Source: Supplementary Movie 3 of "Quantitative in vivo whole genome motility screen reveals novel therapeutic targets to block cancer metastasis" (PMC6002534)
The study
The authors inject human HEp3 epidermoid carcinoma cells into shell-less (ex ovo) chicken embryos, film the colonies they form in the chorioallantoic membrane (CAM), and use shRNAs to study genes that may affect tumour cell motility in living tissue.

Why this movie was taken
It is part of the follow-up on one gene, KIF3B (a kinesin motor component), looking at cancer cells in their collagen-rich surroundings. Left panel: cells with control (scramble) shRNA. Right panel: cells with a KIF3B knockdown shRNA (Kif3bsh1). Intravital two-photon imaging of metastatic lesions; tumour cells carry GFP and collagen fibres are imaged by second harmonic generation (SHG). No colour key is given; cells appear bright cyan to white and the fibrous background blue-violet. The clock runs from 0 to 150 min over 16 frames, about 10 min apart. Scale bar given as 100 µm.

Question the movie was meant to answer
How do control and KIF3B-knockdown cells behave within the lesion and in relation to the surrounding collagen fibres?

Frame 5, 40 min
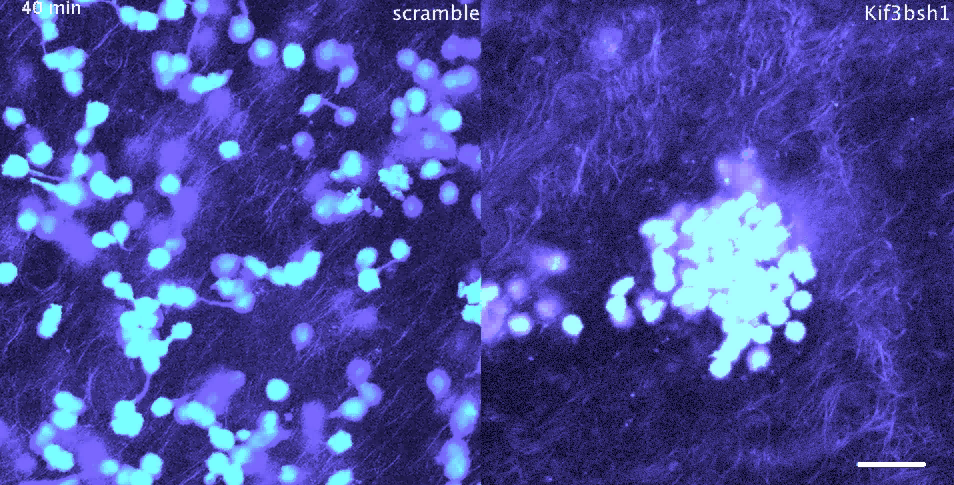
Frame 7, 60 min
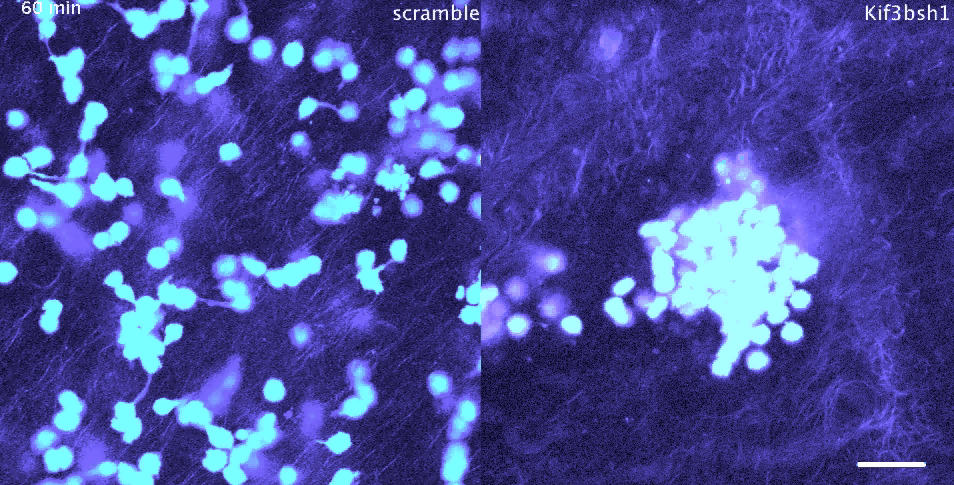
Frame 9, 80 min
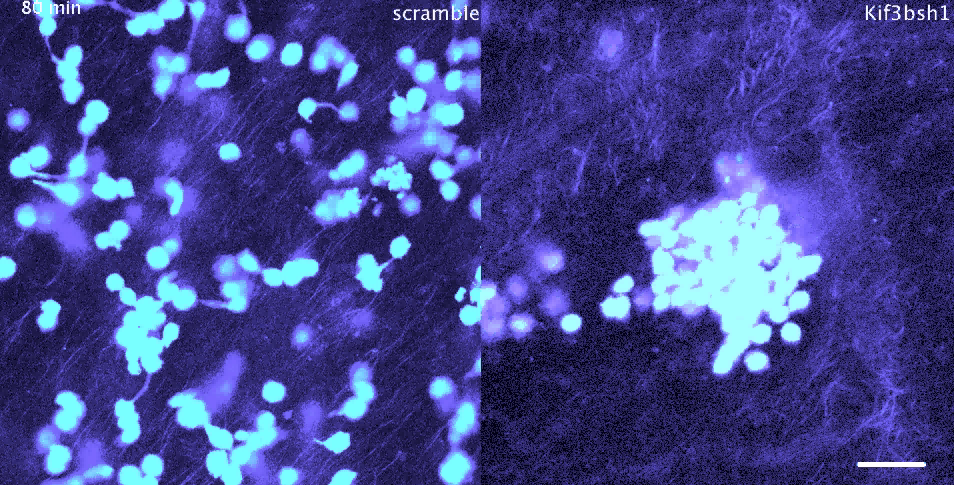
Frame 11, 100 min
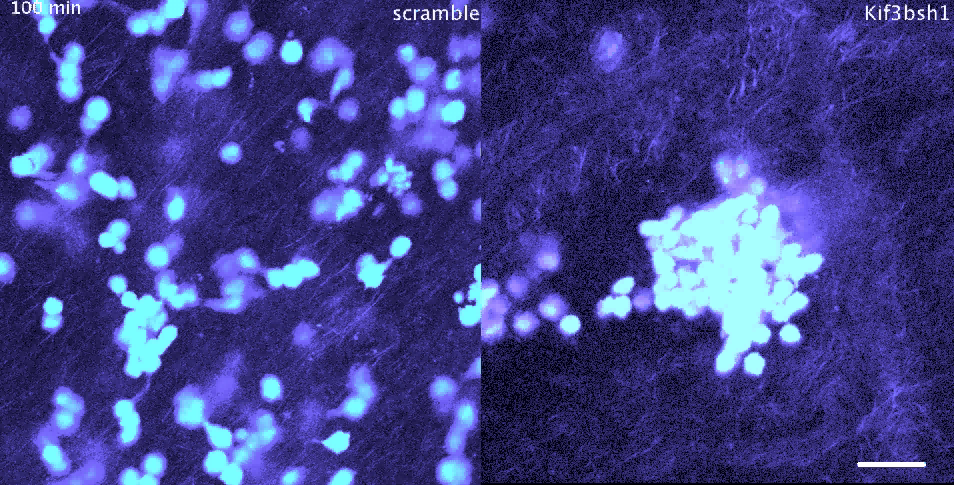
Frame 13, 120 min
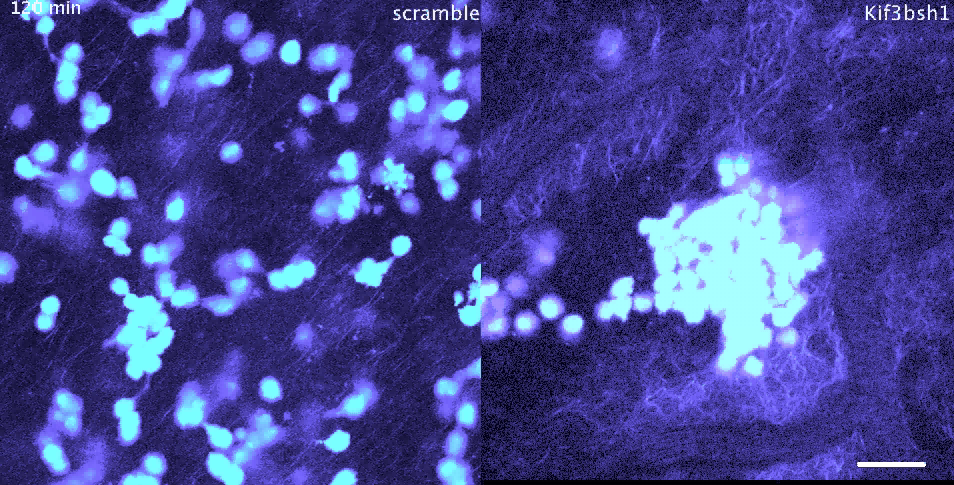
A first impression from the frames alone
A control cell group pulls satellites inward instead of shedding them. Seen: the necked satellite is drawn against the group by about 80 min, the upper teardrop shortens its stalk, and the outline becomes more closed by 150 min. Nothing clearly leaves this group. Inference: contraction along stalks can act as recapture, so in this window part of the motile machinery in the control lesion serves coalescence. That complicates a simple reading of control as dispersing and knockdown as cohesive.

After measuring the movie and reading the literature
Tumour cells move along stalks, joining and leaving groups
In one lesion in a living chick embryo, 9 of 12 stalk-linked pairs of control tumour cells drew closer over 150 min, but in two of these the moving cell was leaving another group at the same time, so joining and shedding happen together.

Two things needed for the claim are missing or against it. Contraction cannot be tested here: there is no force, myosin or adhesion readout, and no marker for whose stalk it is. And the group does lose a cell: a chain cell joined to its top moves from about 34 to 47-50 µm away and a dark gap opens.

What is seen is nonetheless real. The right-hand satellite starts as a round body on a hair-thin stalk, holds still for about 40 min, then moves about 34 µm into the group. Its bridge widens steadily to about 24 µm at three thresholds, with drift at most 2 pixels. The upper teardrop comes in about 27 µm but stays a bead at the edge. Around this group, 3 of 6 bodies or pairs come in, 2 hold and 1 leaves.

Counting stalked pairs over the control field moved me part of the way toward the first reader. Of 12 hand-picked pairs present in frame 1, 9 draw closer or merge, 2 lengthen and 1 holds. Two of the 9 show what 'inward' can mean. One bead goes from 59 µm to contact with an upper cell while moving from 25 to 75 µm from the lower cell it started beside. Another body closes from 63 to 30 µm on one group as it moves from 58 to about 87 µm from its chain. Both trail a new stalk. Joining one group was leaving another.

This is not evidence of net gathering. Stalks formed later by parting are missed by a count from frame 1. Among all tracked neighbours in the control field, distances shorten no more than randomly turned steps would give, though absorbed cells drop out of that test. Nor is joining shown to be special to control cells: one knockdown satellite reaches its mass by 60-70 min. Neither of the two testable other movies repeats an absorption: stalked cells in Movie 4 hold for an hour, and one meeting in Movie 1 ends in parting.

The source paper's figures for this experiment score speed, unsigned displacement, protrusions and fibre or vessel contact, not rejoining. The nearest known work is melanoma coalescence in Matrigel, with related cable contraction and myosin-dependent merging. What is left is two cells passing between groups along stalks in living tissue, in one field. The deciding test is a backward count of stalks, in control and knockdown, on long 3D tracks with two-colour cells.

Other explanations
1) Contraction of stalks by the group reels cells in (recapture): about 20%. For: 9 of 12 pairs shorten along the stalk. Against: A's centre barely moves for 40 min while its bridge thickens; stalk C does not shorten from its far end; no force, myosin or adhesion readout, so untested.
2) Net coalescence that sets control apart from knockdown: about 5%. For: the 9 to 2 count. Against: no contraction among all neighbours, 3 departures (D1, S8, S10), and 1 knockdown satellite reaches its mass at 60-70 min, about 36 µm (identity after merging uncertain). Knockdown stalked pairs were not counted.
3) Focus, drift or saturation: about 5% for A, S8 and S10, as drift is at most 2 px and A's bridge holds at three thresholds. More likely for S9 and S11, whose cells dim. Depth movement cannot be excluded.
4) Sister cells joined by a late division bridge: about 5%, not testable.

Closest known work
Nearest: PMC5338862 (passages read), melanoma in 3D Matrigel: single cells and aggregates merge, with a projection that shortens as if drawing a small aggregate in; anti-CD44 blocks it. Same: bodies come together along a process. Different: in vitro; aggregates mostly; no hand-over between groups in the passages read.
PMC4366230 (passages read): breast lines in Matrigel; probe and facilitator cells form cables that contract. In vitro, tens of hours.
PMC10483614 (passages read): 6 of 30 cancer lines merge by protrusions and outgrowths, needing myosin. In vitro, days.
PMC4435734 (passages read): HT1080 in chick CAM, reversals after exosome-pathway knockdown; no rejoining in the passages read.
PMC6551637 (abstract opening only): commentary on the source screen.
Left as new: single cells passing along stalks between groups in living CAM within 2 h, 2 events in one field.

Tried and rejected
My first reading, that inward and outward movements simply balance with no gathering, was narrowed after counting stalked pairs: 9 of 12 shorten.
Movement toward the local neighbour centroid: rejected, as it scored the visible inward satellite A as -24.7 µm outward at R=70. Its knockdown p=0.025 is dropped; the replacement gave p=0.054 and 0.14.
Whole-component solidity: rejected, changes when chain D joins or drops; replaced by a fixed box without D.
Automatic pair distances in a check are unreliable where seeds switch or merge (C, F, S13); those rest on a check positions or the pictures. For S8 at threshold 150 the tracker jumped to the lower cell; threshold 185 and the pictures agree.
Not run: a full backward count of stalks from the last frame, a stalked-pair count in the knockdown panel, and signed tracks in Movie 1. Without the first, the 9 to 2 count is not evidence of net gathering.
Searches in checks gave no closer in vivo match.

